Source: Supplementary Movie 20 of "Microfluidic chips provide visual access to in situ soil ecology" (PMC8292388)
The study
The authors bury transparent silicone (PDMS)-on-glass microfluidic chips in soil, or incubate them with soil in the laboratory, and watch how soil microbes and minerals enter and how organisms, water and particles interact in the pore space, which is about 7 µm high.

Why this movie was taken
It is one of the general observations of soil organisms and soil particles. The chip was initially filled with malt medium and buried for about two months in a deciduous grove in Lund, Sweden (Experiment 1). The organism is a ciliate from the natural soil community; species not given. Bright-field, no fluorescent marker. Right: the movie, scale bar 50 µm. Left: a drawn schematic and legend: grey, chip (c); brown, soil (s); light blue, water (w); green, microfauna (m); black, unknown (u). Schematic colours are illustrative, not signal. On-screen title: "Soil particles-protist interaction". The methods describe real-time video recording; no clock is printed, and frame interval and duration are not stated for this movie.

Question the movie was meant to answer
How does the ciliate behave around soil particles and aggregates, and does the arrangement of the particles change?

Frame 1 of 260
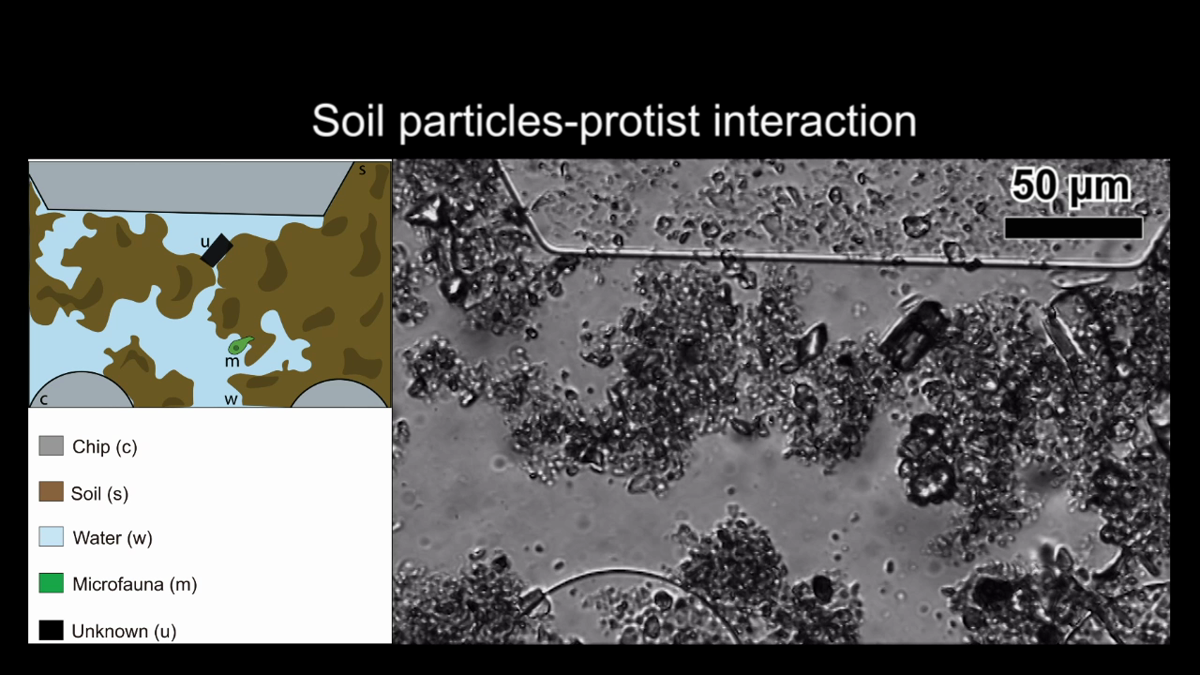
This is a miniature soil pore network: a water-filled space about 7 µm high between chip walls and pillars, where mineral and organic particles have settled over two months of burial. The particles have gathered into loose, granular aggregates separated by open water, with a few larger angular grains and one dark block of unknown identity lodged among them. Microbial cells and their sticky secretions probably help hold such clumps together, but bright-field contrast cannot separate bacteria from fine mineral grains here, nor show any glue.

The animal-like actor is a ciliate, a single-celled protist. In ciliates generally, coordinated beating of cilia drives swimming and draws bacteria toward the mouth; a ceiling this low should keep the cell nearly in one plane and force it to steer around, or squeeze between, the particles. The movie tests whether its pushing and the water it moves can shift grains, open passages or break up aggregates.

For now the pore space serves as the baseline. Water forms a continuous channel between the upper aggregates and the clump beside the rounded pillar, with only small scattered particles in it. One candidate for the ciliate lies in the narrow water film between the chip wall and the angular grains: a smooth, pale, slender body a little over 20 µm long. A single frame cannot show whether it moves, or which grains are loose.

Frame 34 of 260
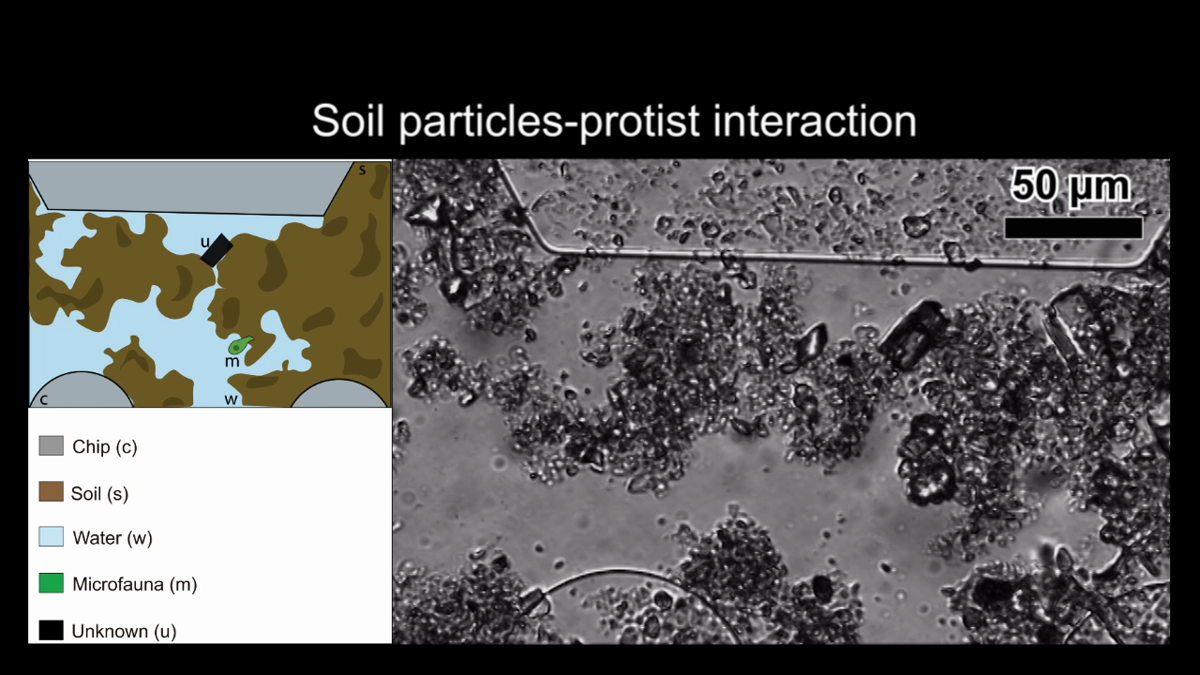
A slender cell, probably the ciliate, is pushing into a tight gap at the aggregate margin while the soil framework holds still. The pale body, a little over 20 µm long, slides about 20 µm along the narrow water film between the chip wall and the angular grains. It wedges in where the film narrows toward the end of the wall, and its granular inside becomes hard to separate from the grains. Its smooth outline, rounded rear and steady travel fit a swimming protist, although no cilia or mouth can be resolved.

A smaller oval body, nearer 8–10 µm, travels almost 20 µm the other way past the dark block and turns from a narrow rod through a bent outline to a ring that touches the aggregate. It could be another, flexible protist or a flattened particle tumbling in water displaced by the larger cell; the frames do not decide.

The block, the large rounded cluster and the main aggregates keep their positions. Passage along existing water-filled gaps has therefore not visibly rearranged the larger soil structures, which are probably wedged or stuck together.

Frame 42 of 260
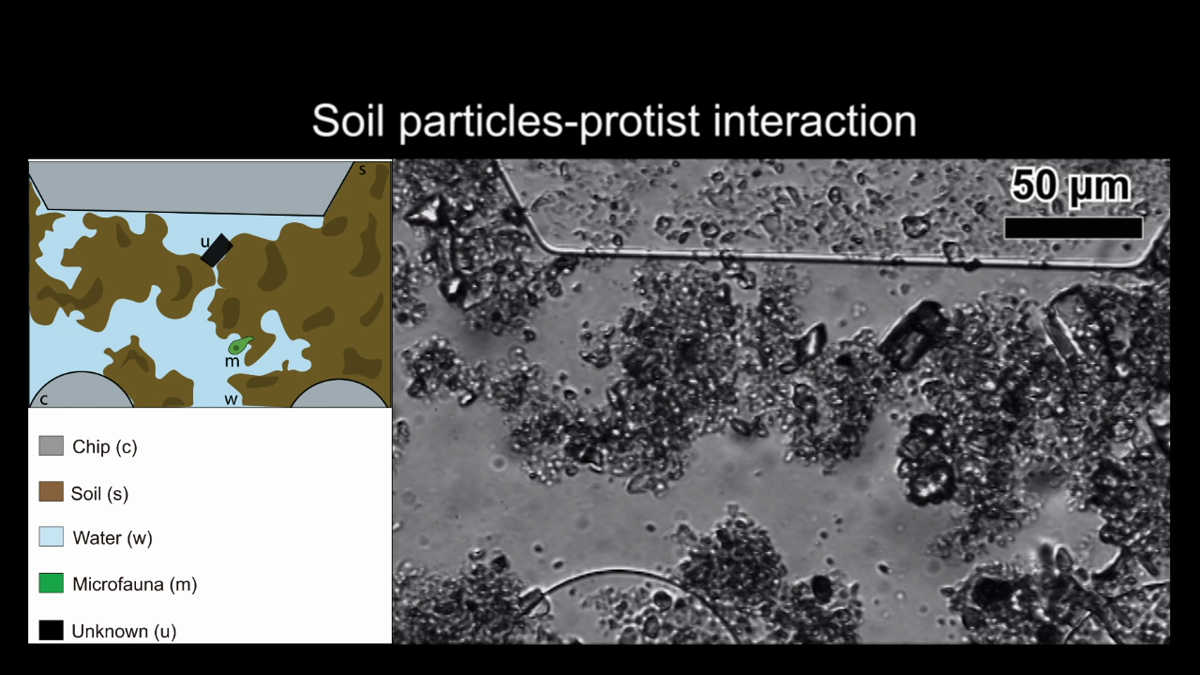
The slender cell, probably the ciliate, stays wedged in the gap at the end of the chip wall and keeps working there. The texture inside the gap changes from moment to moment, several times more than in the packed soil just beside it, while the cell's rounded rear stays close to one place. This fits a cell probing or pressing among grains, though the body is hard to outline and no feeding is visible.

The smaller oval body by the dark block loses its separate outline and merges with the aggregate's edge. It may be a flexible protist spreading over the grains or a flattened particle coming to rest. A tiny blurred speck drifts about 10 µm through the water near the block and slows, so it is either a small swimmer or carried by a weak local current.

The aggregates, the block, the angular grains and the rounded cluster keep their positions, and the water passage beside the pillar-side clump stays open. Even the small dark particle in the open water below the rounded cluster barely moves. The cell's effect is therefore confined to the gap it occupies.

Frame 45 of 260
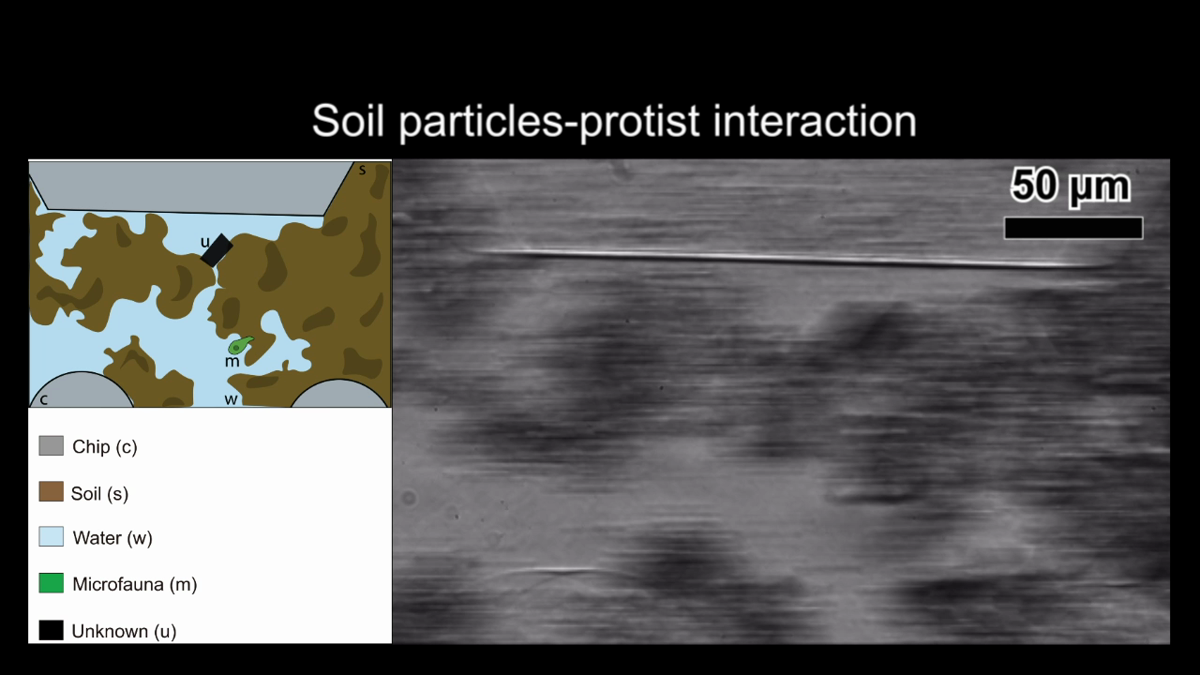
The soil system shows no biological change that can be read here. The chip itself is moving under the microscope: the fixed wall and the pillar smear sideways together with every aggregate, so this is neither a current through the pore nor a ciliate dragging particles along. The broad arrangement survives in the blur, with the dark block, the rounded cluster and the pillar-side clump still in the same order around the open water, which gives no sign that the aggregates have broken up.

In a water layer only about 7 µm high, viscosity dominates over inertia, so water and settled grains should travel with the chip and the shift itself probably disturbs them little. Individual grains and any swimming cell are unresolvable for now, so the ciliate's presence and any local displacement of particles must be judged once the view settles. The operator may be repositioning to find or follow an organism, but that is a guess.

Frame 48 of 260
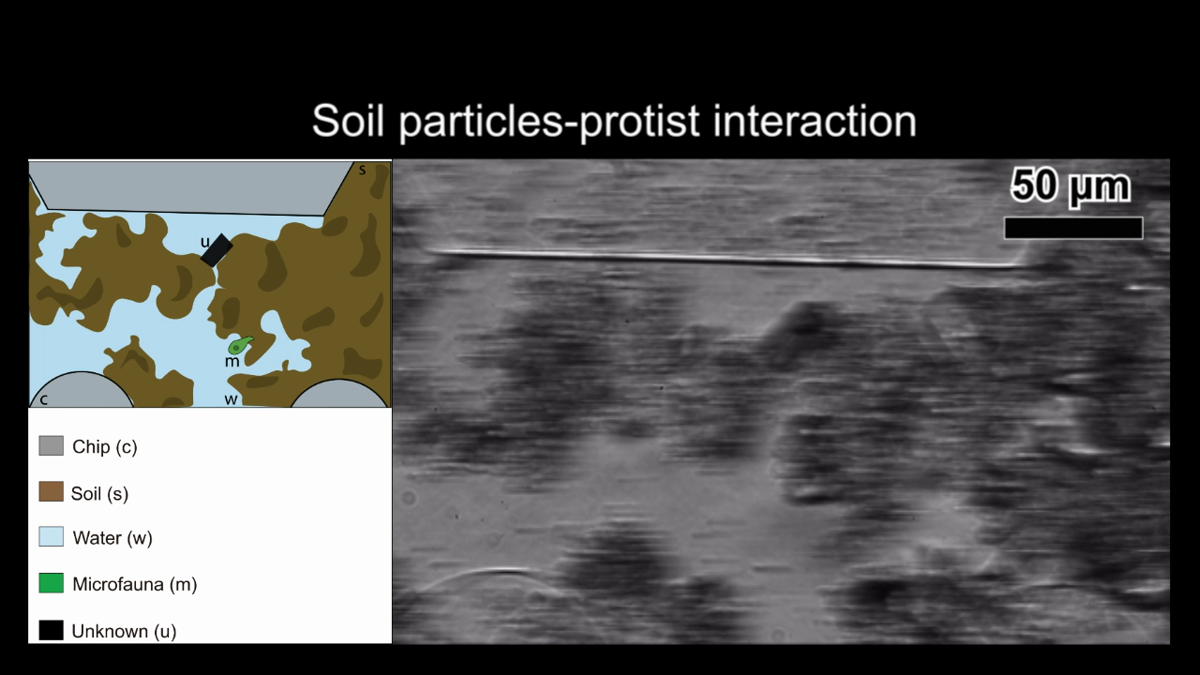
The soil pore network again shows no biological change. The chip is still sliding under the microscope, but the smear is now shorter, and the aggregates come back into view in the same order along the same water passage. The dark block still sits above the rounded cluster, which keeps a compact, clearly bounded lower edge, and the pillar-side clump is still separated from both by open water. Wall, pillar and soil shift together, so the grains are travelling with the chip. That fits clumps that are settled, wedged or stuck together, though a gentle shift like this hardly tests how firmly they hold.

The shift brings more of the dense soil packed beyond the end of the chip wall into view. The water below the rounded cluster, near where the authors draw the ciliate, holds only a few short streaks, probably small particles drawn out by the motion. No ciliate can be recognised there, but a small or transparent cell could still be lost in this blur.

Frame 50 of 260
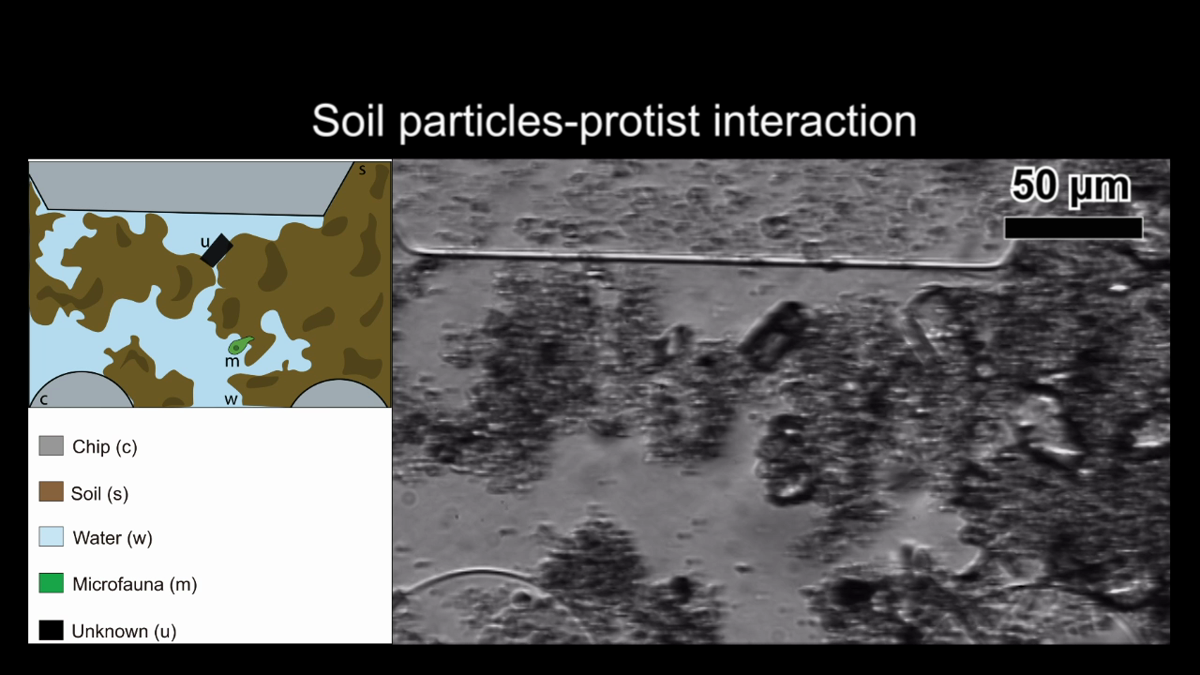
The soil framework has come through the chip's movement intact. As the smear almost clears, the aggregates regain their granular texture in the same arrangement: the dark block is lodged above the rounded cluster, the angular grains lie near the end of the chip wall, and the water passage beside the pillar-side clump is open. No clump has visibly split or shed grains, which fits particles that are settled, wedged or bound, perhaps by microbial secretions, though none can be seen.

The slender cell is probably still inside the gap between the wall's end and the angular grains. That gap is filled with faint drawn-out streaks instead of clear water, although the remaining blur hides any outline. At the lower margin of the aggregate beside the rounded cluster, where the authors' drawing puts the ciliate, no cell is recognisable. The soft, dark, elongated patch by the small water pocket there has been in the same place since the first frame, so it is probably an out-of-focus particle.

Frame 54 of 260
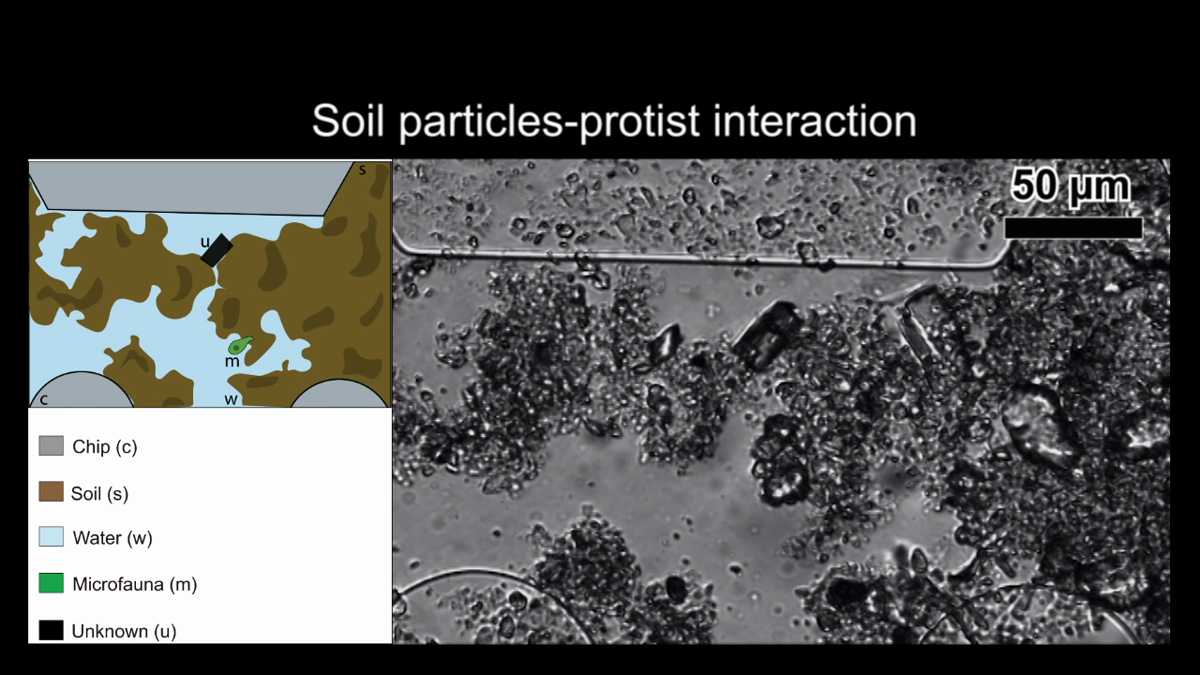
The ciliate has backed out of, or turned round in, the gap at the end of the chip wall and is swimming away along the water film. As the smear clears, its blurred, drawn-out body, with a bright curved margin, lies beside the angular grains, and the gap it had filled behind it is now clear water. By the end of the interval its rear has moved roughly 10 µm further from the wall's end, toward the dark block. The soil around it is sharp, so the blur is the cell's own motion, probably driven by cilia that cannot be resolved here.

The larger structure survived both the chip's movement and the cell's stay in the gap. The aggregates prove to be densely packed with grains mostly a few micrometres across, and even the ragged, thinly attached tongue of grains below the rounded cluster is still in place. Such fine particles probably hold together by surface attraction, wedging and perhaps microbial secretions, but many bacteria are of similar size and cannot be told from minerals here. A smooth oval body nearly 10 µm long, at the edge of the pillar-side aggregate, stays still; it could be a cyst, a resting cell or a grain.

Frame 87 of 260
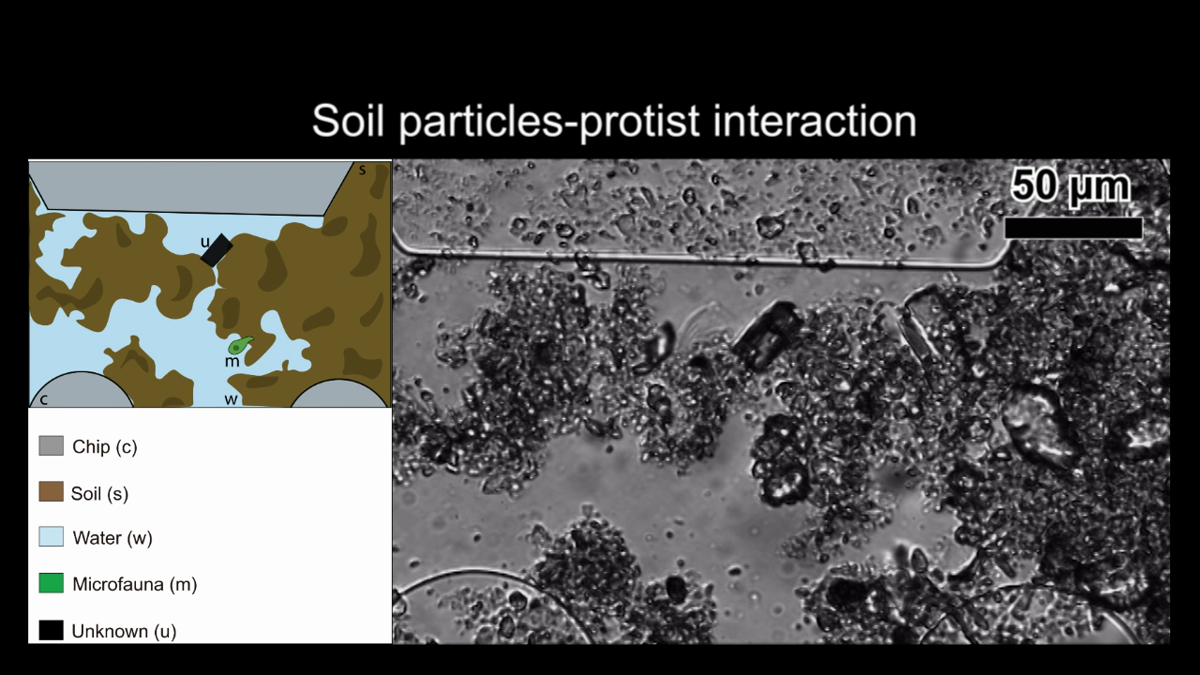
A flexible, nearly transparent cell, very probably the ciliate, is exploring the aggregate surface and has just shifted a grain. It first lingers near the angular grains by the end of the chip wall, where its outline, roughly 15 µm across, rounds up and curls along the aggregate edge. It then glides quickly past the dark block, covering some 60 µm through the open water film, and arrives as a curved, motion-blurred outline in the bay beyond. Pausing at surfaces and then swimming off fits foraging, though no feeding is visible.

As the cell arrives, the pointed grain in the bay tilts more upright and blurs, while its neighbours and the dark block stay put. The cell probably pushed it directly, or moved it with water driven by its cilia; contact is not resolved. So some grains are loose within an otherwise stable aggregate.

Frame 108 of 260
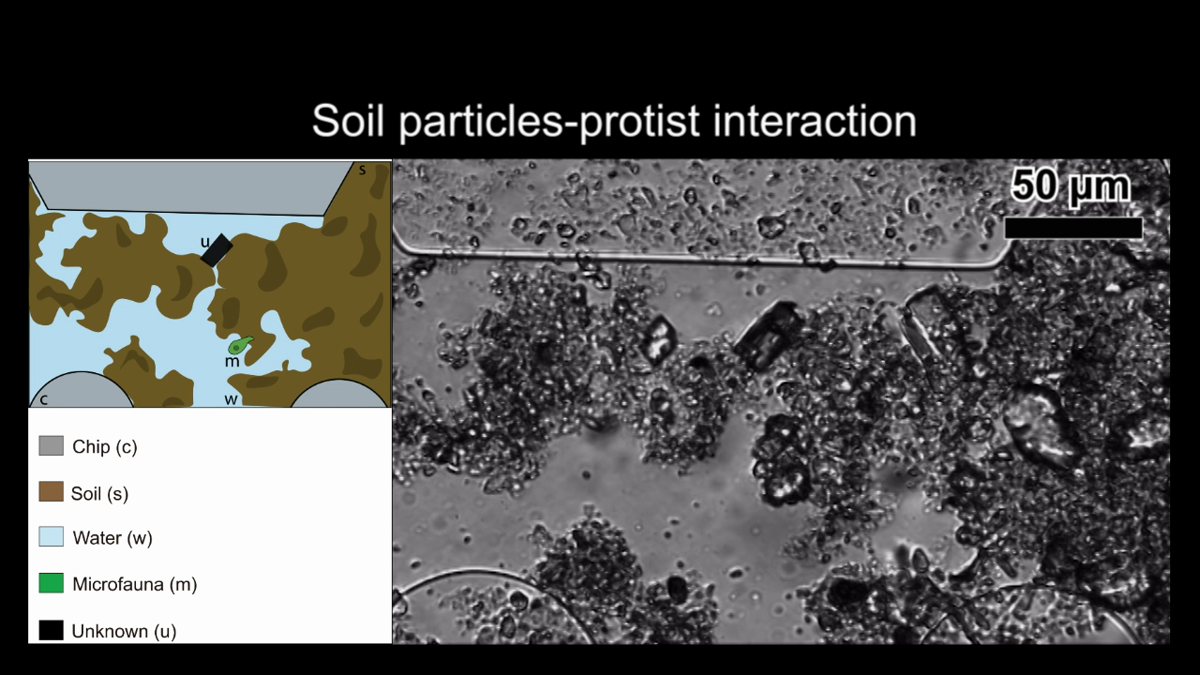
The cell first presses against a grain and then appears to burrow into the aggregate, loosening grains along its way. In the bay beside the dark block its thin, domed outline abuts the pointed grain, which flips to show a much broader face. The cell then flattens against the aggregate and disappears among the particles, while the grain keeps rocking and sharpens in a new orientation.

After the cell is lost from view, the disturbance moves deeper. An oval grain inside the lobe below the bay abruptly changes its appearance while the soil a few micrometres away does not, and then a small elongated particle at the lobe's margin on the main water passage darkens and blurs, as if tilted or lifted out of focus. These sites span roughly 45–50 µm, so a flexible cell squeezing through the lobe is the likeliest cause, though its body cannot be seen there. At the same time a small dark particle in open water, several micrometres from that margin, shifts about 8 µm without contact, so the hidden cell probably also pushes water ahead of it.

The lobe, the dark block and the rounded cluster keep their places: the cell shifts loose grains without breaking up the aggregate. It may be seeking bacteria between particles, but no feeding is visible.

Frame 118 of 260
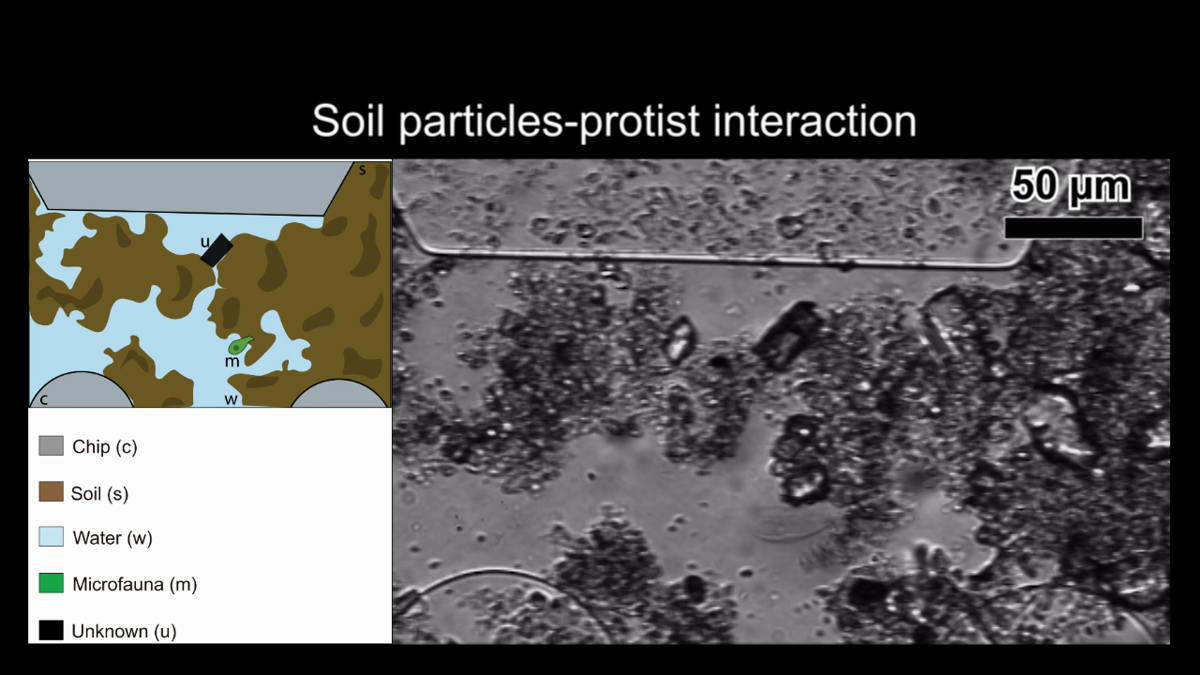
The ciliate has probably worked its way out through the lobe and is now swimming freely across the main water passage. Its thin, curved outline appears in open water just beyond the elongated particle that had darkened at the lobe's margin. At the same moment the oval grain inside the lobe regains most of its earlier look, as if the body that had lifted or tilted it were gone. Together these support burrowing, although the exit itself is not resolved.

The cell then glides obliquely past the lobe to the water below the rounded cluster, near the fringe of loose grains where the authors draw the ciliate. Relative to the soil, it covers roughly 50 µm, much faster than it moved among the particles. Open water offers little obstruction, so coordinated ciliary beating probably drives this run. A pair of small dark particles in its path shifts by about 5 µm, so the passing cell or its flow moves loose material in open water too. The nearly transparent body appears up to 30 µm long, stretched by motion blur; its fine parallel streaks could be surface ridges or ciliary rows, but blur may also create them.

The aggregates keep their arrangement, and their common sideways shift is the chip moving again.

